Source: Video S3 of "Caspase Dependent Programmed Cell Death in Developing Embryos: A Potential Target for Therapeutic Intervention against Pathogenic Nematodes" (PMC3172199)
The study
The authors take embryonic stages (eggs and microfilariae, the first-stage larvae) from adult females of Setaria digitata, a filarial nematode parasite of cattle, culture them, and use flow cytometry and microscopy to test whether various compounds affect their survival and cause programmed cell death.

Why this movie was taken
Motility of microfilariae, scored under an inverted microscope, was used as a marker of viability. This is one of three clips: untreated control, 6 h and 24 h of treatment. This one is captioned as 24 h with 10 µM plumbagin (printed "10 µm"), a plant compound known to raise reactive oxygen species in other cells. Cultures were kept in RPMI-1640 with 10% serum at 37°C. Single panel, transmitted light, no fluorescent marker. The suspension contains microfilariae and eggs. Frame interval, magnification and scale are not given, and no clock is printed. The field is positioned differently in the first and last frames; the paper does not say why.

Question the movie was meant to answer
How motile are the microfilariae after 24 h in plumbagin?

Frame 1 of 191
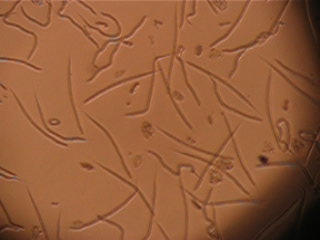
These are first-stage larvae of *Setaria digitata*, the stage that normally circulates in cattle blood, cultured with eggs taken from the same adult females. Each microfilaria is a slender cuticle-covered tube pressurised by fluid. In nematodes generally, longitudinal body-wall muscle on the dorsal and ventral sides contracts in alternation under motor-neuron control, and the elastic cuticle and internal pressure restore length, so a healthy microfilaria coils and lashes almost continuously. That needs ATP, working nerve and muscle, and an intact body wall. Motility therefore tests whole-animal function, though paralysis alone would not prove death. Plumbagin is a naphthoquinone that raises reactive oxygen species in other cells; the clip asks how much movement survives 24 h of it.

Most larvae here lie extended, straight or in shallow arcs, while others hold sharp, angular bends and a few are looped. Few show the tight coils or smooth S-waves expected of vigorous swimmers, so muscle drive is probably low, and the kinks may mean that the body wall has lost turgor or locally stiffened. Granular, rounded bodies between them are probably eggs or degenerating embryos. A single frame cannot separate immobile larvae from ones caught mid-stroke; whether these postures persist will decide that.

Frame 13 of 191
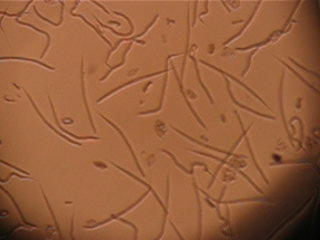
The microfilariae are producing no detectable body movement over this interval. Straight larvae stay straight, the sharply kinked one keeps its angles, and the looped and intertwined larvae hold the same curves and crossing points. Larvae, eggs and loose fragments all shift together in one direction, with their spacing unchanged, so the field moved under the microscope and no animal swam.

This supports the earlier suspicion that the bends are fixed postures and not strokes caught midway. Alternating dorsal and ventral contraction should change a larva's curvature even without carrying it forward, and none does. The mix of extended and kinked bodies argues against one uniform spastic contraction. More likely, muscle drive has failed and some body walls have lost turgor or stiffened, perhaps after oxidative damage and ATP loss, though the clip shows neither. With the frame interval unknown, this window may be short, so slow or intermittent twitches are not yet excluded, and immobility alone cannot distinguish paralysis from death.

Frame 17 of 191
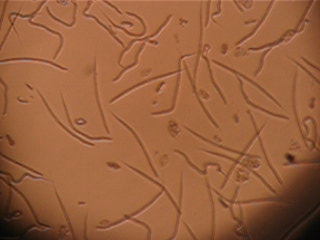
The microfilariae still generate no visible bending, so this interval extends the picture of failed or strongly suppressed locomotion without adding a new event. Larvae that cross one another keep the same crossing points and angles, the looped larva stays looped, and the slender ends that can be followed neither flick nor curl. Larvae, granular embryos and small loose fragments all move by about the same distance in one direction. That fits continued movement of the field better than swimming, and a live larva thrashing nearby would be expected to jostle its neighbours unequally.

The sameness across straight and kinked animals suggests that loss of movement is general, not confined to the visibly distorted larvae. Straight larvae may therefore be just as impaired, perhaps because neuromuscular drive or energy supply fails without the body wall buckling. That mechanism remains a guess, and the short window still leaves rare twitches and reversible paralysis possible.

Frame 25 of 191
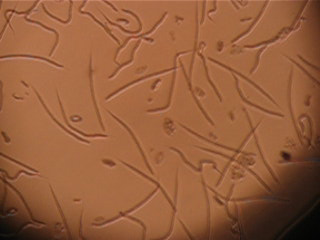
The microfilariae remain motionless relative to one another, so this interval adds observation time but no new event. Larvae, egg-like bodies and fragments again shift together by about the same small amount. The crossed larvae beside the granular clusters keep their crossing points, and the angular and looped larvae keep their bends. No tapered end that can be followed visibly sweeps against its neighbours.

The clusters and loose fragments touching or near larvae also hold their spacing, which adds a little: even weak lashing should stir the surrounding fluid or nudge them. Most bodies have probably settled on the dish floor, where a larva with working muscle could still bend. Loss of neuromuscular drive therefore remains the likeliest reading, possibly downstream of oxidative damage, which the clip cannot show. Reversible paralysis and death still look alike here, and infrequent or very small twitches could be missed.

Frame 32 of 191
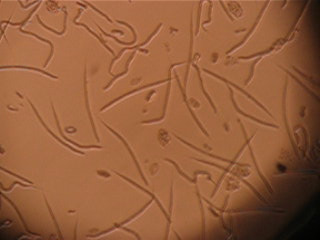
The microfilariae still show no body bending of their own. The kinked larva keeps the same two angles, the small hooked end beside it stays hooked, and the intertwined pair holds its crossing and twist. The whole population shifts together while the view moves, and straight larvae stay as fixed as bent ones. This strengthens the case for general failure of neuromuscular output, though it adds nothing on whether the animals are paralysed or dead.

The movement of the view brings in two more rounded, granular bodies, probably eggs or early embryos. Their coarse contents could be normal embryonic cells or breakdown, and transmitted light at this resolution cannot tell which, so they give no reading of plumbagin's effect on embryos. A faint, blurred body that had overlain one straight larva does not travel with it but stays fixed in the image. It is therefore probably dirt in the optics and not a swelling of the body wall, and the gap opening between them is not evidence that the larva moved.

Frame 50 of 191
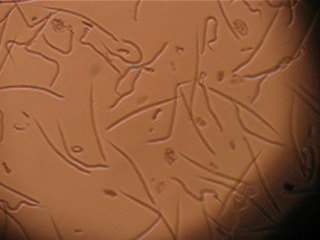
One microfilaria begins to bend slowly, the first change of posture that any larva makes. It is the larva whose tapered end lies beside the dark oval body and which meets another larva in a V. From about frame 41 its tapered part moves one way while the part nearer the V moves the other, so a nearly straight body starts to bow. The change is only a fraction of a body width. Because the two parts move in opposite directions while the other arm of the V and the oval body stay put, drift of the view cannot produce it. Weak, local muscle contraction is the likeliest cause. It starts close to when the view reverses, so passive flexing is not excluded, but a faster slide earlier left this larva straight.

Nearly all the others remain inert: the kinked, looped and intertwined animals keep their angles and crossings. The view carries larvae, eggs and fragments one way and then slips back, with all of them reversing together, which fits movement of the dish or camera and not swimming. More of a hairpin-bent larva comes into view and it holds its shape too. The granular egg clusters look paler as they enter the shaded edge, which is a lighting effect and not evidence of lysis.

Neuromuscular output is therefore strongly suppressed in most animals, but probably not abolished in all.

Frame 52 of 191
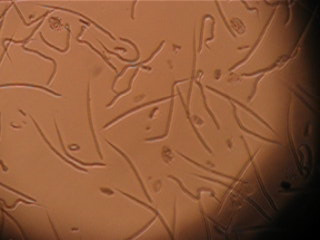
The slowly bowing microfilaria beside the dark oval body probably continues to bend, but two frames add too small a change to be sure. The others produce no bending of their own: straight larvae keep their line, and the hairpin-bent, looped and intertwined animals keep their angles and crossings. Larvae, eggs and fragments all shift together by a similar small amount, again fitting movement of the field and not swimming. The crossed larvae at the shaded edge also hold their crossing while their tapered ends stay in line with their bodies, so there is no sign of a twitch there either.

The pale rounded bodies beside those crossed larvae become harder to make out, but they lie in uneven shade, so this is not evidence that embryos are breaking down. Strongly reduced neuromuscular drive remains the likeliest reading for the population. So brief a window adds little against infrequent twitches, and it cannot tell paralysis from death in the still animals.

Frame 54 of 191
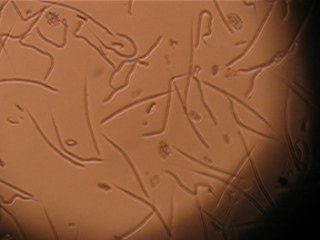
The microfilaria beside the dark oval body stays bowed, with at most a very slight further bend, and the others show no motor output. Two more frames add almost no observation time. The angular, looped and intertwined larvae keep every bend and crossing, while larvae, eggs and loose fragments all shift together by the same small step, as expected when the dish or camera moves and no animal swims. The tightly looped larva at the shaded margin also keeps its loop. A coil is a posture that active microfilariae pass through, so its persistence here fits a body no longer being driven, though so short a window cannot show that it is permanent.

Larvae entering the shade look darker and double-edged, which comes from the uneven lighting and does not show thickening or separation of the cuticle. Strongly reduced neuromuscular drive remains the likeliest reading, with its cause unseen.

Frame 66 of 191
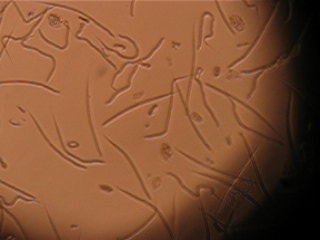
The bowing microfilaria beside the dark oval body goes on bending, more slowly than at first, while its neighbours stay still. Its tapered part and the part near the V again shift in opposite directions, so the body is curving and not being carried along. Such slow, small flexion is far from the lashing expected of a healthy larva, and probably reflects weak residual contraction.

The other larvae generate no visible bending. The sharply kinked, hairpin-bent and intertwined larvae keep their angles and crossings, while larvae, eggs and fragments drift together by a small amount. Where two nearly straight larvae converge at the shaded margin, more of their thin ends can be traced at the close, but the ends extend without curling or sweeping. Changed shading has probably made the tapered tips easier to see, and refraction at the edge of the shade can make them look slightly displaced; neither shows evidence of crawling. The looped larva nearby held its coil until the shade deepened over it, so its disappearance is a loss of illumination and not uncoiling or escape.

Neuromuscular drive is therefore strongly reduced across the population, with at least one larva probably not yet fully paralysed.

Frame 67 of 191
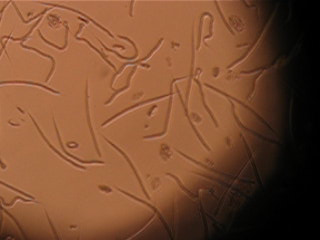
The microfilariae show no motor output across this single-frame step, which is too brief to add much against rare twitches or to register the slow bending of the larva beside the dark oval body. The two larvae that meet near the shaded margin keep their separate curves and the angle between them. The kinked, hairpin-bent and intertwined animals hold their shapes too, and the small displacement is shared with eggs and fragments, so the field probably moved and no larva swam.

The larvae at the margin lose visible length only because the shade advances over them: the long larva nearest the edge fades almost completely, and the converging tips darken where they lie. This supports the earlier reading that their tips had become easier to see through lighting and not through crawling, and it means their fading should not be read as withdrawal or lysis. Strongly reduced neuromuscular drive remains likely, with paralysis and death not separable in the still animals.

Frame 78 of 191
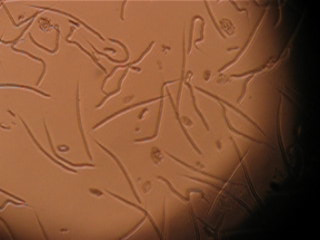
The bowed microfilaria beside the dark oval body finishes its slow bend and then holds the new curve, while the others show no motor output. A contraction that stops and is held, without the opposite side answering at once, is unlike the continuous alternating bends of a swimming larva.

Returning light now allows a firmer check of the animals at the shaded margin. The two converging larvae that had faded reappear with about the same curves and angle, and the crossed pair below them keeps its crossing. Their disappearance was therefore loss of illumination, as I suggested, and not withdrawal or lysis. One of the crossed larvae switches between a dark and a bright outline as the shade moves. This is refraction under uneven light and does not show its contents clearing.

Larvae, eggs and fragments barely shift at first, then slide together in one direction, so the dish or view moved and no animal swam. The long, gently curved larva that had faded at the margin is lit again and shows no lashing. The kinked, hairpin-bent and intertwined animals hold their shapes. Widespread loss of neuromuscular drive remains likely, though its cause is unseen.

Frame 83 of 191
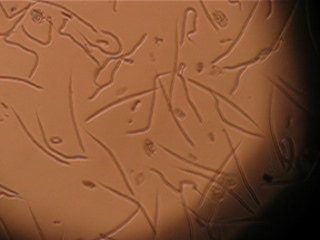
The microfilariae show no new motor output, and the bowed larva beside the dark oval body simply holds its curve. The lit area now reaches the tightly looped larva at the shaded margin again. It lies against the same long larva, beside the same dark granule, as before the shade covered it, and its coil has the same form. A working body wall would be expected to open or tighten such a coil, so its persistence adds to the picture of lost neuromuscular drive in most animals. The crossed and kinked larvae keep their angles while sliding together with eggs and fragments, as the field moves.

Rounded, granular bodies beside the crossed larvae become distinct again with better light. This supports the earlier view that their fading was shading and not embryo breakdown, although visible outlines say nothing about whether they are viable. The knotted larva near the margin also stays attached to its granular clump without tugging it. Paralysis and death remain inseparable in the still animals.

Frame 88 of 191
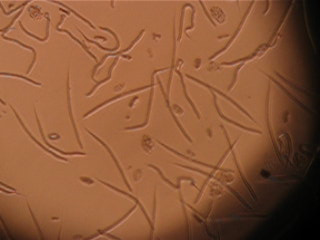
The microfilariae show no new motor output: the bowed larva beside the dark oval body holds its curve, and the coiled larva at the shaded margin keeps its narrow loop and its position against the long larva beside it. The coil has the form it had before the shade covered it, so its posture is probably held passively. The two nearly parallel larvae above it gain visible length as the light reaches them, without changing their curves, so they are being revealed and are not crawling. Larvae, eggs and fragments again make the same small shift together.

More light also shows a convoluted mass next to the coil, perhaps tangled larvae or clumped embryonic material. Nothing in it visibly writhes, but it is too dim to count as a firm test of motility. The sampled larvae still fit a widespread loss of neuromuscular drive, with its cause unseen and paralysis not separable from death in the still animals.

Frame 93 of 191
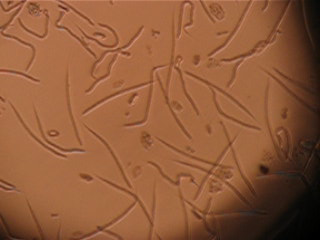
The microfilariae show no new motor output, and the advancing light now gives a better view of the animals at the shaded margin. The coiled larva keeps its narrow loop and its contact with the long larva beside it, adding a little to the evidence that its posture is held passively. Below it, a nearly straight larva emerges from shade and can be traced to what looks like a sharp bend, or a crossing with a second body. Its visible part does not sweep or flex, so the added length is not extension. Larvae, eggs and fragments again share one small shift.

The convoluted mass beside the coil now shows tube-like curves, making tangled larvae somewhat more likely than embryonic material alone. Those curves hold their arrangement, but the tangle is still too dim to exclude small twitches. A patch of fine granules nearby also becomes visible; it was faintly present before, so it is not fresh release from a lysing embryo. Widespread neuromuscular failure remains likely, although the bow still held by the larva beside the dark oval body argues that not every animal is without drive.

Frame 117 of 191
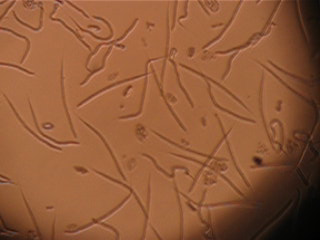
A second microfilaria changes position very slowly over this longer stretch. It is the shallowly bent one of the two converging larvae: its upper part shifts toward its concave side while its far end shifts slightly the other way, and the larva beside it stays put. The shift is small, about a tenth of a body width, and looks more like a pivot than a bend. Weak contraction or passive drift could each produce it. The larva beside the dark oval body holds its bow throughout. At this point the field has almost returned to where it began, so that bow can be compared directly with the straighter line it had at the start.

The other larvae show no motor output. The kinked, intertwined and crossed animals keep their angles while moving with the eggs and fragments, and the coiled larva at the shaded margin neither tightens nor opens. As the light reaches further, the sharp bend beside the coil resolves into three arms meeting at one point, so at least two bodies probably touch or cross there, and the angles between the arms hold. The neighbouring tangle shows clearer loops that do not visibly writhe, although its dim parts remain a weak test.

Motor failure is therefore widespread but probably incomplete.

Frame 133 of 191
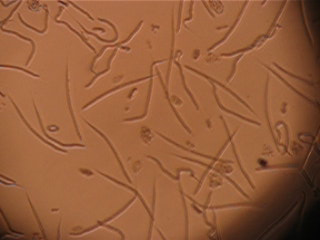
The bowed microfilaria beside the dark oval body begins to unbend. After holding its curve for about 50 frames, from about frame 128 the part near the V moves back toward its earlier line. A bend that forms, holds and then reverses suggests weak muscle acting, or relaxing, and not simply settling. It starts about when the view changes direction, as the first bend did, so a disturbance of the fluid is not excluded. The shallowly bent converging larva also shifts a little more.

The others show no motor output. Larvae, eggs and fragments first slide together one way, then reverse and slide back past where they started, which points to movement of the dish or view. Against this, the kinked, intertwined and crossed larvae keep every angle, the coiled larva at the shaded margin keeps its narrow loop, and the three arms meeting beside it hold their junction. The neighbouring tangle looks like at least one looped larva lying against granular material, and it does not tug at the granules.

Most animals are therefore without visible drive, perhaps through oxidative damage or energy loss, which is a guess. At least one is probably still alive.

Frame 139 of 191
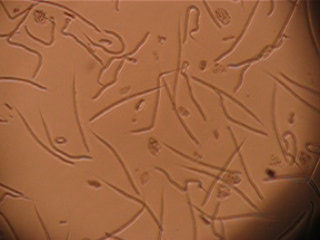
The microfilaria beside the dark oval body now makes its fastest change of the clip so far. Its tapered part, the part near the V and the part beyond it move in alternating directions, so its bow is being undone along the length. Three neighbouring regions moving in opposite senses are hard to explain by drift of the animal or of the view. Weak, slow flexion by surviving muscle is the likeliest cause, although passive recoil is not excluded.

The others stay still. Larvae, eggs and fragments slide together in one steady direction, while the kinked, intertwined and crossed animals keep their angles. The narrow-looped larva by the shaded margin stays closed beside its long neighbour, and the fine granules near it keep their cluster.

As the view moves, two limbs at its edge prove to be the hairpin-bent larva with a hooked end that was followed earlier. Its arms neither open nor close while they can be traced, so its apparent growth is exposure and not bending. In a larva with working muscle, alternating contraction should soon change so tight a bend. Its persistence fits lost neuromuscular drive in that animal, with paralysis and death not separable there.

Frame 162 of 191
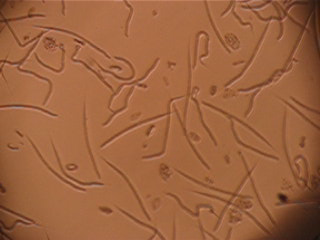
The microfilaria beside the dark oval body goes on flexing, passes its starting line and begins to curve the opposite way. Both directions of bend in one animal suggest that some muscle on each side may still shorten, but so slowly that the body makes less than one full cycle in the whole clip. Near the opposite margin, a bent larva beside the V-shaped one also shifts by a small fraction of a body width while its neighbours hold still. That may be a further weak movement, though it lies close to the edge of the view.

The rest show no motor output, and a new group joins the sample. As larvae, eggs and debris slide together, a wavy larva and a tangle of bent bodies are exposed at the upper edge. Wavy outlines could be mistaken for swimming strokes, but in a swimming nematode the bends should travel along the body. The wavy larva keeps its bends in place as it is uncovered, so these are probably fixed postures. The tangle does not visibly writhe either, though it is followed too briefly to exclude weak twitches.

The hairpin, kinked, crossed and narrow-looped larvae also keep their shapes. Loss of neuromuscular drive is therefore widespread but probably incomplete.

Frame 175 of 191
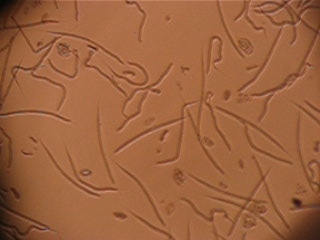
The microfilaria beside the dark oval body keeps curving slowly in its new direction, and the bent larva beside the V-shaped one near the opposite margin also shifts a little further. Both changes are much smaller and slower than swimming strokes. They fit weak residual contraction, with passive movement less likely for the first and still open for the second.

The tangled group can now be followed long enough to count as a better test, and it shows no motor output. Its bent bodies keep their hooks and crossings while sliding with larvae, eggs and debris by the same amount, so neither writhing nor swimming is evident. The wavy larva also holds its bends as its folded upper end comes into view, supporting the earlier reading that these are fixed postures and not travelling waves.

Another bent larva and more of the angular bodies are exposed at the opposite margin, and they hold their shapes too, though this newly exposed larva is followed only briefly. The narrow-looped larva is being cut off by the edge of the view; its visible part stays looped, so it is not uncoiling. Strong suppression of neuromuscular drive remains the likeliest reading for the population; oxidative damage or energy failure behind it is a guess.

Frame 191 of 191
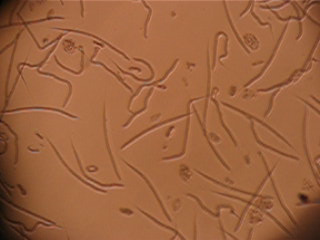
The microfilariae end the clip almost immotile. The larva beside the dark oval body adds a last slight bend and then nearly stops; over the clip it has bowed one way, held, and curved back past its starting line by about half a body width in total. Nearly all the others stay as they were: larvae, eggs and debris make one shared slide, while the hairpin, wavy, kinked and tangled animals keep their bends and crossings. The bent larva at the newly exposed margin also holds its shape. A rounded granular body beside it is probably an egg or embryo, and its viability cannot be read.

For the clip's question, then, no larva coils, lashes or swims after 24 h in plumbagin, but at least one probably still flexes very slowly, so not every animal can be called dead. In the authors' untreated clip larvae change shape from one frame to the next, and after 6 h many still bend, including sharply kinked ones. Stillness here is therefore a real loss of movement and not a limit of the recording, if the three clips share a frame rate. Failed muscle drive or energy supply is more likely than body-wall buckling alone. Oxidative damage upstream is plausible but unseen, and separating death from paralysis needs washout or a viability test.

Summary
Microfilariae move when longitudinal body-wall muscle, driven by motor neurons and fuelled by ATP, contracts against the elastic cuticle and internal pressure. Healthy larvae coil and lash almost continuously, as they do in the authors' untreated clip. After 24 h in plumbagin almost all are still: straight, curved, sharply kinked, looped and intertwined larvae keep their shapes from frame 1 to 191. The clear exception is one larva whose tapered end lies beside a dark oval body. It bows slowly from about frame 41 to 75, holds to about 128, then unbends and curves the other way. Two others shift by smaller amounts, perhaps passively. Larvae, eggs and debris share one path, out to about frame 43, back to about 127, then out again, with a slight shared rotation. This fits movement of the dish or camera and explains the different first and last fields. Larvae at the shaded margin fade and return (frames 67–83) because lighting changes, not because they withdraw or lyse. Widespread loss of neuromuscular drive or energy is likely. In cancer cells plumbagin raises oxygen radicals and lowers ATP production [PMC5773707]; neither is visible here.

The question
Motility is nearly, but probably not wholly, absent. No larva coils, lashes or swims, and at least one probably flexes very slowly, by about half a body width over the whole clip. Frames 1 and 117 are the best comparison, because the field returns almost to its starting position: other bright, in-focus larvae match closely while this one has bowed. Its parts move in opposite directions while its neighbours stay put, so drift cannot explain it; passive flexing is less likely but not excluded, since both bends begin about when the view reverses. The other clips make a graded comparison: untreated larvae change shape between consecutive frames, and at 6 h many still bend within 10 to 20 frames. Limits are the unknown frame interval, low resolution, dim margin and one field per condition. The clip shows loss of movement, not death, and does not test apoptosis or reactive oxygen species.

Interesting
First, one larva still bends while its neighbours do not. It may have partial muscle function, or be flexed passively by fluid or elastic recoil. I am confident of the shape change and moderately sure that it is active. Longer recordings from a fixed camera, with washout and a heat-killed control, would test it. Sensitivity may vary between animals and species: in adult *C. elegans*, 30 and 60 µM plumbagin prolonged survival and 100 µM was toxic [PMC3135594].

Second, straight larvae lie beside sharply angled and hairpin-bent ones. The angles could mean buckling, stiffened muscle or handling damage. Sharply bent larvae also appear at 6 h, where some still move, so a kink alone does not mark a dead or collapsed animal. The cause is a guess. Scoring bend angles in all three conditions, with electron microscopy of muscle and cuticle, would test it.

Third, rounded bodies differ in granularity, some are clustered, and one small oval has a clear centre. They could be embryos at different stages, degenerating embryos or an empty shell. I have low confidence in any identity. Higher-magnification staging with viability and DNA-fragmentation stains, against time-matched controls, would separate these.

